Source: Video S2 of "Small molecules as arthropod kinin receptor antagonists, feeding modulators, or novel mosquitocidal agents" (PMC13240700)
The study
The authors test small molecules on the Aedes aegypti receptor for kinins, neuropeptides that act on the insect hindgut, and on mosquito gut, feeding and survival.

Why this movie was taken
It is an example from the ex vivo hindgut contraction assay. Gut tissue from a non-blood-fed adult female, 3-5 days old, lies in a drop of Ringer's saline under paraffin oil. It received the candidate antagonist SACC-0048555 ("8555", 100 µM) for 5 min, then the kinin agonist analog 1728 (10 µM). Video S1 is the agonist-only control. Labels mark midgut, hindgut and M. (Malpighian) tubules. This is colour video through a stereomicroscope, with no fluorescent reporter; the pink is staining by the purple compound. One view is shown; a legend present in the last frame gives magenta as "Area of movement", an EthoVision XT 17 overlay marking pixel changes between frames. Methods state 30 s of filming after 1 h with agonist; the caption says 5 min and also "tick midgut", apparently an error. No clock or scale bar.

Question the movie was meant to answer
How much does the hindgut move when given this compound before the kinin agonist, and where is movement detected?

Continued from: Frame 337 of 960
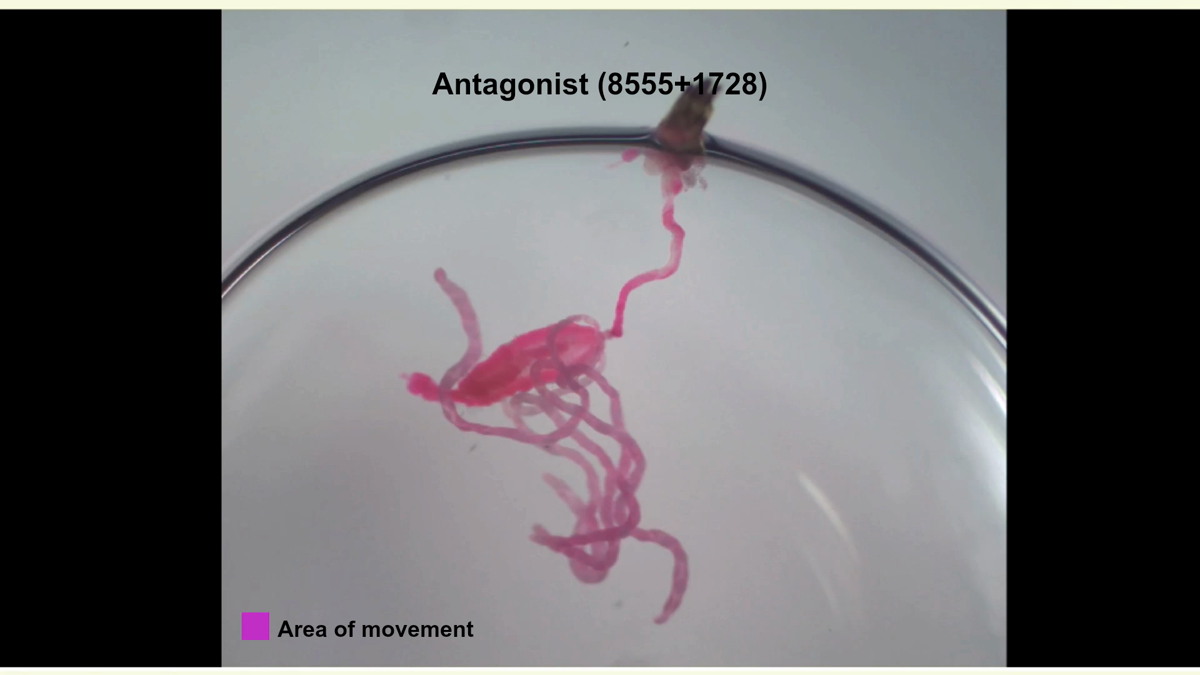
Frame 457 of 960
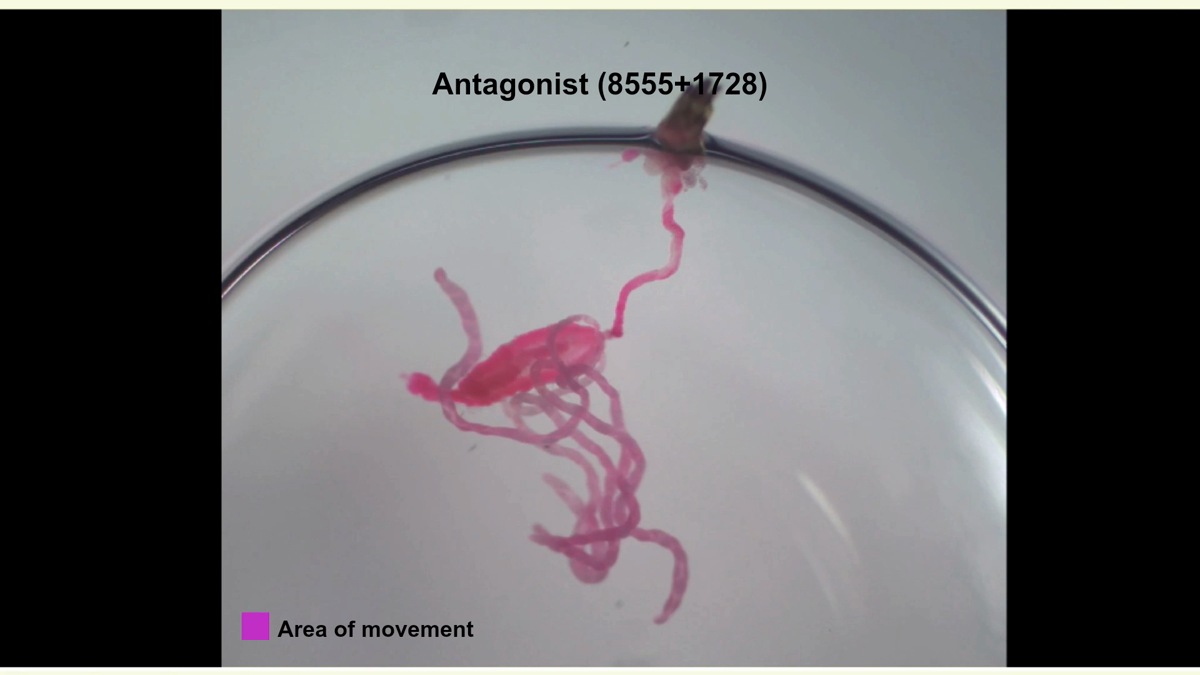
The hindgut muscle stays quiet for another 120 frames, about 4 s if the movie spans 30 s. The last trace of the earlier contraction fades, so the tube is back to essentially its resting shape. No narrowing travels along it, the midgut and tubules are not pulled, and no twitch interrupts the rest.

No movement signal of any extent is visible on the gut, while specks still come and go at the drop's edge, which shows that detection was working. Together with the unchanged tissue, this makes sustained, vigorous contraction under 8555 plus 1728 less likely. It fits weakened kinin drive, without separating receptor block from desensitization, muscle depression or a slow natural rhythm.

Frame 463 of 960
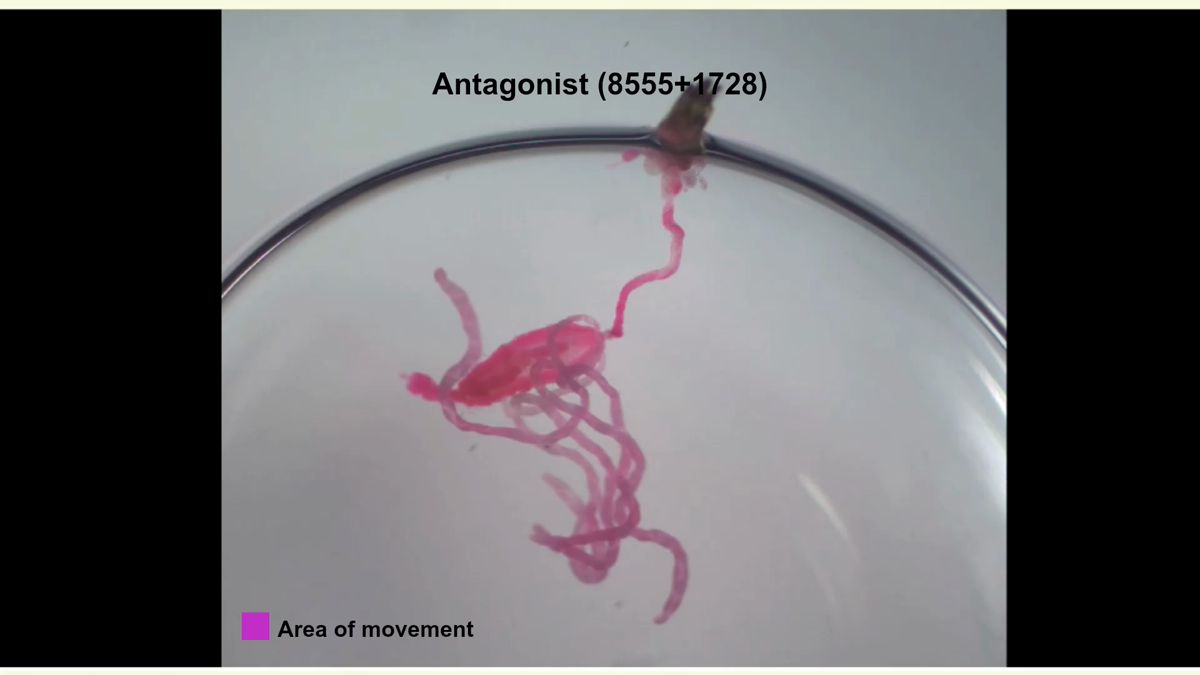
The hindgut muscle does not visibly change over these six frames, about 0.2 s if the movie spans 30 s. The tube keeps its width, angular bend and paler stretch, the midgut and tubules stay in place, and no movement signal marks the gut. The slight difference in tone across the scene affects the empty saline as much as the tissue, so it comes from the image rather than from muscle or stain.

So short an interval adds almost nothing to the quiet spell already described, because a slow visceral contraction would barely progress in this time. It shows only that no quick twitch or sudden shortening began here. The case that 8555 weakens the kinin drive is neither stronger nor weaker than before.

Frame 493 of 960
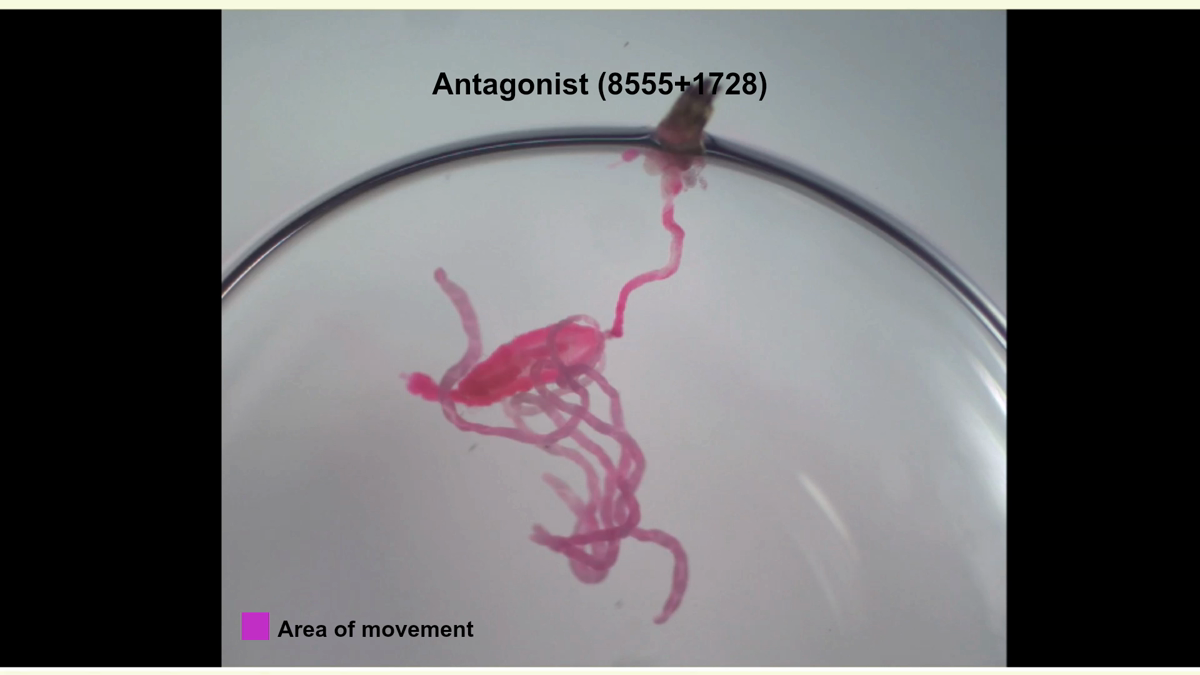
The hindgut muscle stays quiet for another 30 frames, about 1 s if the movie spans 30 s, bringing the quiet spell to nearly 9 s. The tube keeps its width, angular bend and paler stretch, no narrowing travels toward the attached end, and the midgut and tubules are not tugged. No movement signal marks the gut at any moment examined.

These moments are closer together than in most of the quiet spell, no more than about 0.3 s apart, so a contraction of ordinary visceral speed and visible size would probably have been caught partway. That makes a missed contraction less likely here, although a very small wall shift or a single-frame movement signal could still escape. The muscle is probably resting or holding steady tone. Weak kinin drive under 8555 remains compatible with this, but so do desensitization, general muscle depression and a long natural pause.

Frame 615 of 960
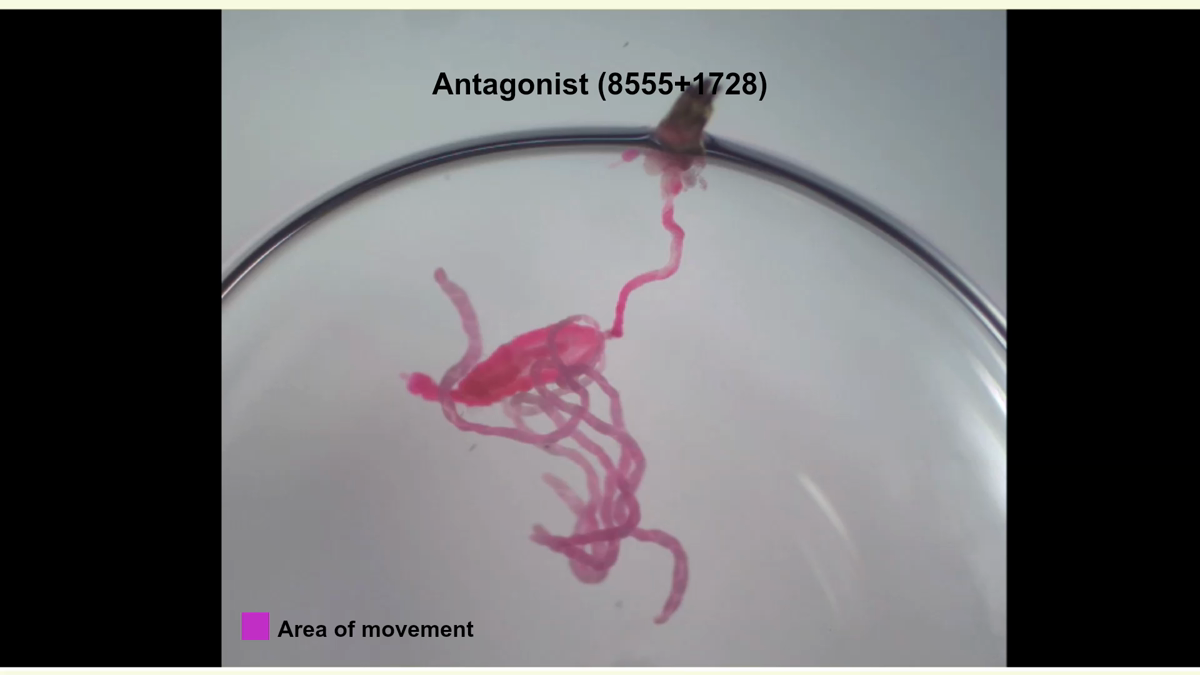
The hindgut muscle remains quiet for another 122 frames, about 4 s if the movie spans 30 s, extending the quiet spell to roughly 12.5 s. The tube keeps its width and bends throughout, without even a brief twitch, the midgut and tubules are not tugged, and no more than a stray speck of movement signal touches the gut.

The paler stretch also stays in the same place. If it reflects clearer contents rather than thinner wall, those contents are not visibly being carried toward the anus, so the hindgut is probably not propelling much here.

The midgut shows no visible contraction of its own either. Such widespread stillness is compatible with weakened kinin drive under 8555. Because the hindgut contracted once earlier, its muscle had not wholly lost the ability to shorten, but partial depression of visceral muscle, or loss of vigour in the isolated tissue, remains possible.

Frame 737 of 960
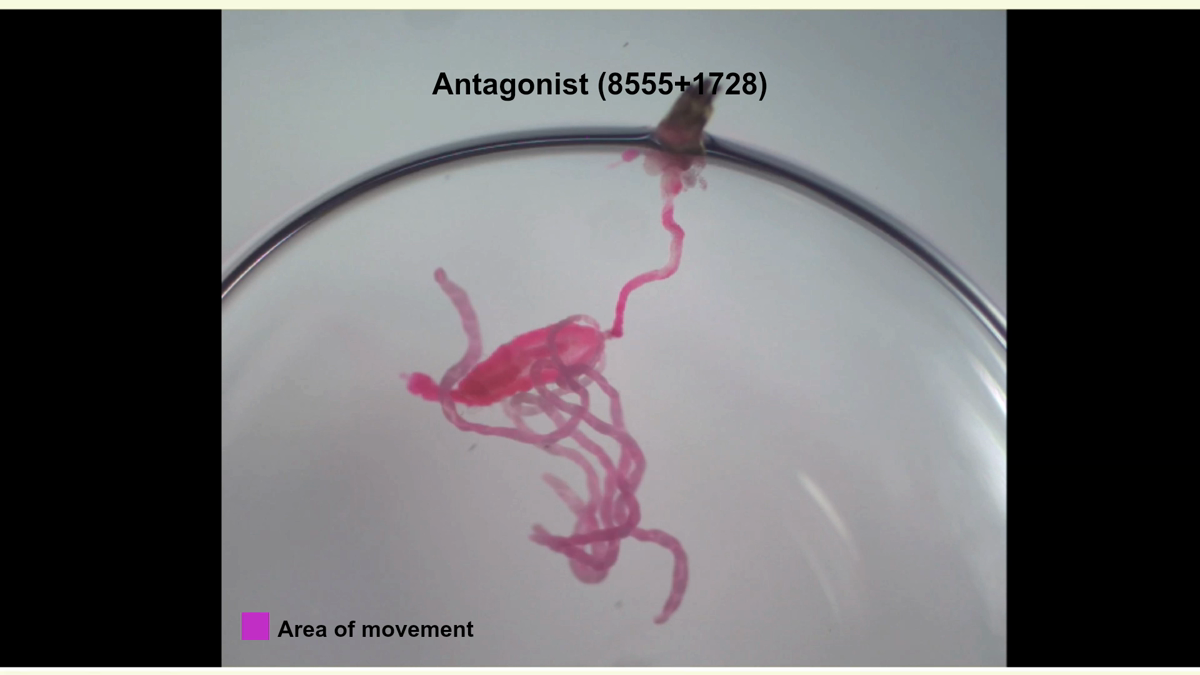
The hindgut muscle remains visibly quiet for another 122 frames, about 4 s if the movie spans 30 s, so the quiet spell now lasts roughly 16 s, over half the footage. The tube keeps its width, bends and paler stretch without a brief twitch, the midgut is not tugged, and no movement signal marks the gut although specks at the drop's edge show that detection is running.

The early contraction has not recurred. The hindgut therefore has no strong, regular rhythm under 8555 plus 1728, and any rhythm it keeps has a period longer than this pause. Weakened kinin drive remains compatible, as do desensitization and partial muscle depression.

The still Malpighian tubules do not help choose between these. Kinin there regulates epithelial fluid secretion, which could continue or stop without moving the tubules, so this movie cannot show whether 8555 blocks the receptor in stellate cells.

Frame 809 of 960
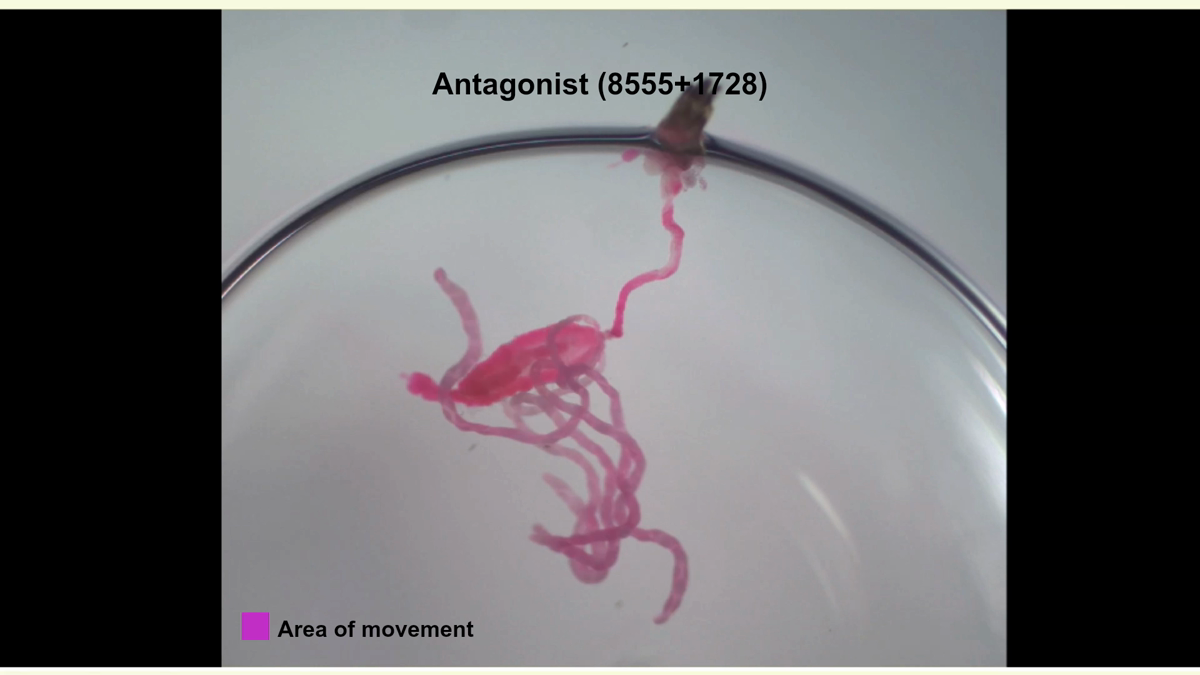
The hindgut muscle does not visibly change over these 72 frames, about 2 s if the movie spans 30 s, and the quiet spell now reaches roughly 18.5 s. The tube keeps its width, angular bend and paler stretch from the midgut to the attached end, the soft tissue there does not pucker or sway, and the midgut is not tugged. No movement signal marks the gut at any moment examined. With these moments about 0.4 s apart, a visible contraction lasting a second should have been caught, though a brief twitch could be missed.

The hindgut therefore probably has little or no phasic activity under 8555 plus 1728 in this stretch. A steady tone would also go undetected, because a muscle held at constant length moves nothing. The quiet remains compatible with weakened kinin drive, but the longer duration alone does not separate this from desensitization or general muscle depression.

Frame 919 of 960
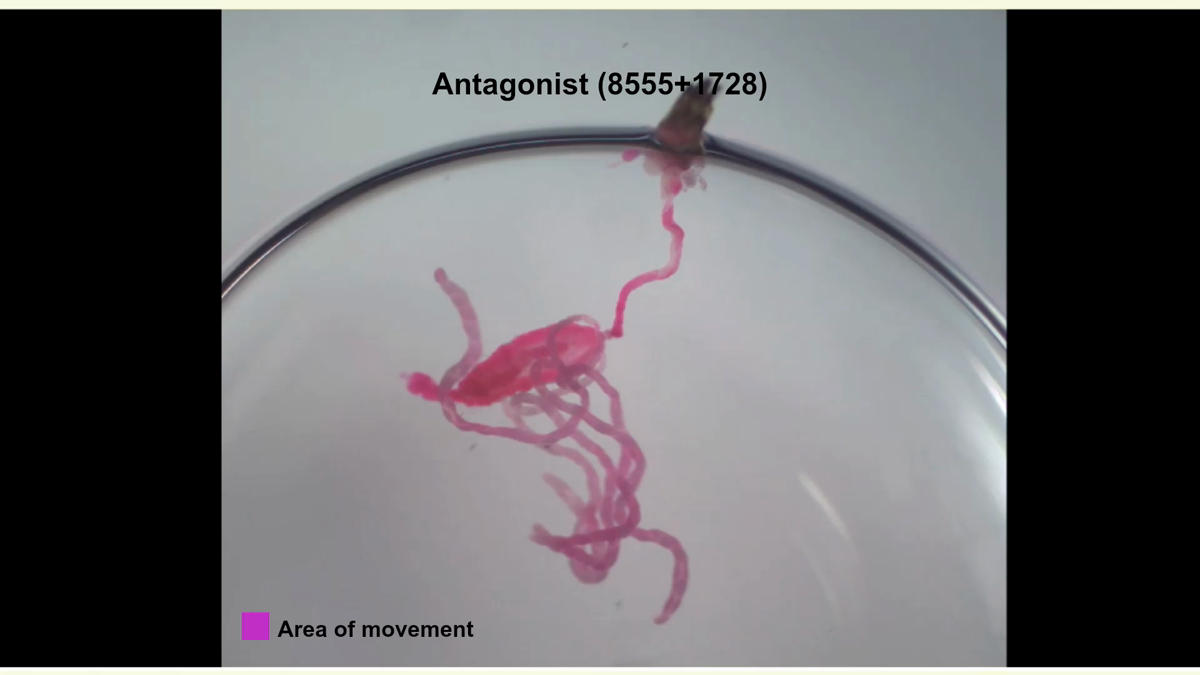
The hindgut muscle does not visibly change over these 110 frames, about 3.4 s if the movie spans 30 s, bringing the quiet spell to roughly 22 s. The tube keeps its width, bends and paler stretch, no narrowing travels along it, no brief twitch occurs, and neither the midgut nor the soft tissue at the attached end is pulled. Slight shifts in tint along the wall are no larger than the flicker between neighbouring moments.

The missing movement signal supports this, because specks still come and go at the drop's edge and show that detection is running. Under 8555 plus 1728, the hindgut makes no frequent or large contractions, and its visible motility is confined to the one early contraction. That would fit weakened kinin drive, but desensitization and partial muscle depression remain open.

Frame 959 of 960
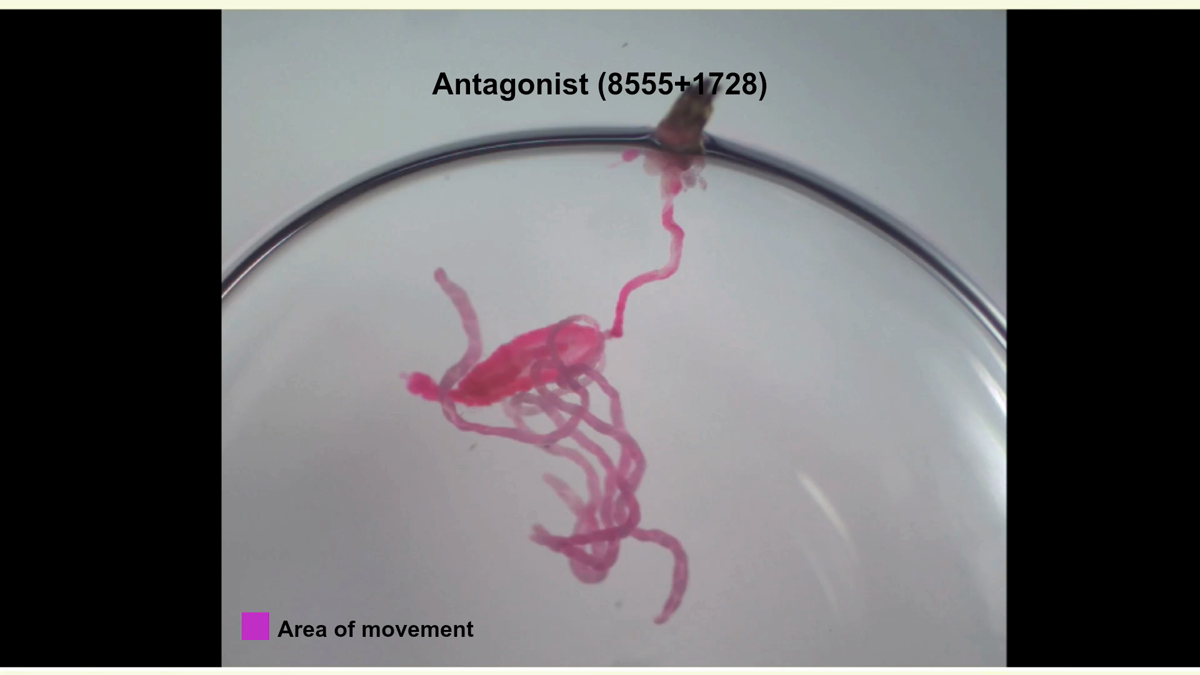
The hindgut muscle stays visibly quiet to the end of the movie. Over these last 40 frames, about 1.2 s if the movie spans 30 s, the tube keeps its width, bends and paler stretch, and neither the midgut nor the soft tissue at the attached end is pulled. No movement signal marks the gut, although the readout still flickers at the drop's edge, and the quiet spell ends at roughly 23 s.

Under 8555 plus 1728, the hindgut therefore made one weak contraction early on, strongest near the attached end and in the limb leading to the midgut, then relaxed and stayed at rest. It moved by less than half of its own width and never dragged the midgut. So little phasic activity is what weakened kinin drive to the muscle would produce. The contraction shows that the muscle could still shorten, but receptor block still cannot be told from desensitization, partial muscle depression or lost vigour in this preparation alone.

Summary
The mosquito hindgut moves urine and waste toward the anus by contractions of its visceral muscle, which kinins can stimulate through a G protein-coupled receptor. Here the isolated gut had received 8555, then agonist 1728.

Times assume that the movie spans 30 s. The first 1.7 s are probably a held picture, and the hindgut then stays still until about 4 s. At about 4.2 s it makes one weak contraction. Its end near the attached tissue swings sideways and the limb leading to the midgut is drawn toward the attached end, by a third to nearly half of the tube's width. The movement rises over about 1 s, holds for about 0.6 s, is half undone by about 6.4 s and fades slowly until about 10 s. No travelling ring of narrowing is visible. The midgut and tubules are not dragged. For the rest of the movie the hindgut stays at rest in the shape it had before the contraction.

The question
The hindgut moved very little under 8555 plus 1728: one weak contraction in the whole movie. Movement was detected from frame 133, over nearly the whole hindgut at first (133 to 145), then mainly beside the midgut and near the attached end. The signal nearly vanished while the contracted posture was held (171 to 177), returned during relaxation (183 to 219) and left only slivers until about frame 249. It was drawn for single frames, so its blinking is a display effect, but the tissue itself moved. Specks at the drop's edge up to frame 943 show that detection kept running, so the later silence on the gut is real.

In the agonist-only control, Video S1, the readout marks about seven bouts of movement, covering midgut and tubules as well as hindgut, and the midgut ends up pulled toward the attached end. The longest bout also shows signal in empty saline, so some of it may be disturbance of the preparation. The comparison fits inhibition by 8555, but it is one gut each, with different layout and staining and possibly different playback speed. It cannot identify receptor block as the cause.

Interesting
1. The hindgut near the attached end reached its limit and began to return before the stretch beside the midgut did, with a lag of several tenths of a second to nearly 1 s. The contraction might start in the terminal hindgut and spread toward the midgut, or the slack tube might be pulled along late. The order is fairly certain, the cause is not. Calcium imaging of the muscle, or cutting the hindgut free from the attached tissue, could separate these.

2. The Malpighian tubules take on a duller, more violet hue than the midgut. The tubules might bind the compound differently, transport it into their lumen or hold it at another pH, but their natural pigment could also contribute. I am moderately sure of the difference and unsure of its meaning. Unstained controls, confocal imaging if the compound fluoresces, and transport inhibitors would test it.

3. The middle hindgut is paler than its two ends from the first frame, and later movement signal largely spares it although it moves. It moves mainly along its own length and contrasts less with the saline, so the readout probably underestimates motion there. The pallor could reflect a thinner wall, clearer contents or less compound uptake. The pallor is fairly certain, its cause is not. Sections, muscle staining and a luminal tracer could separate these.

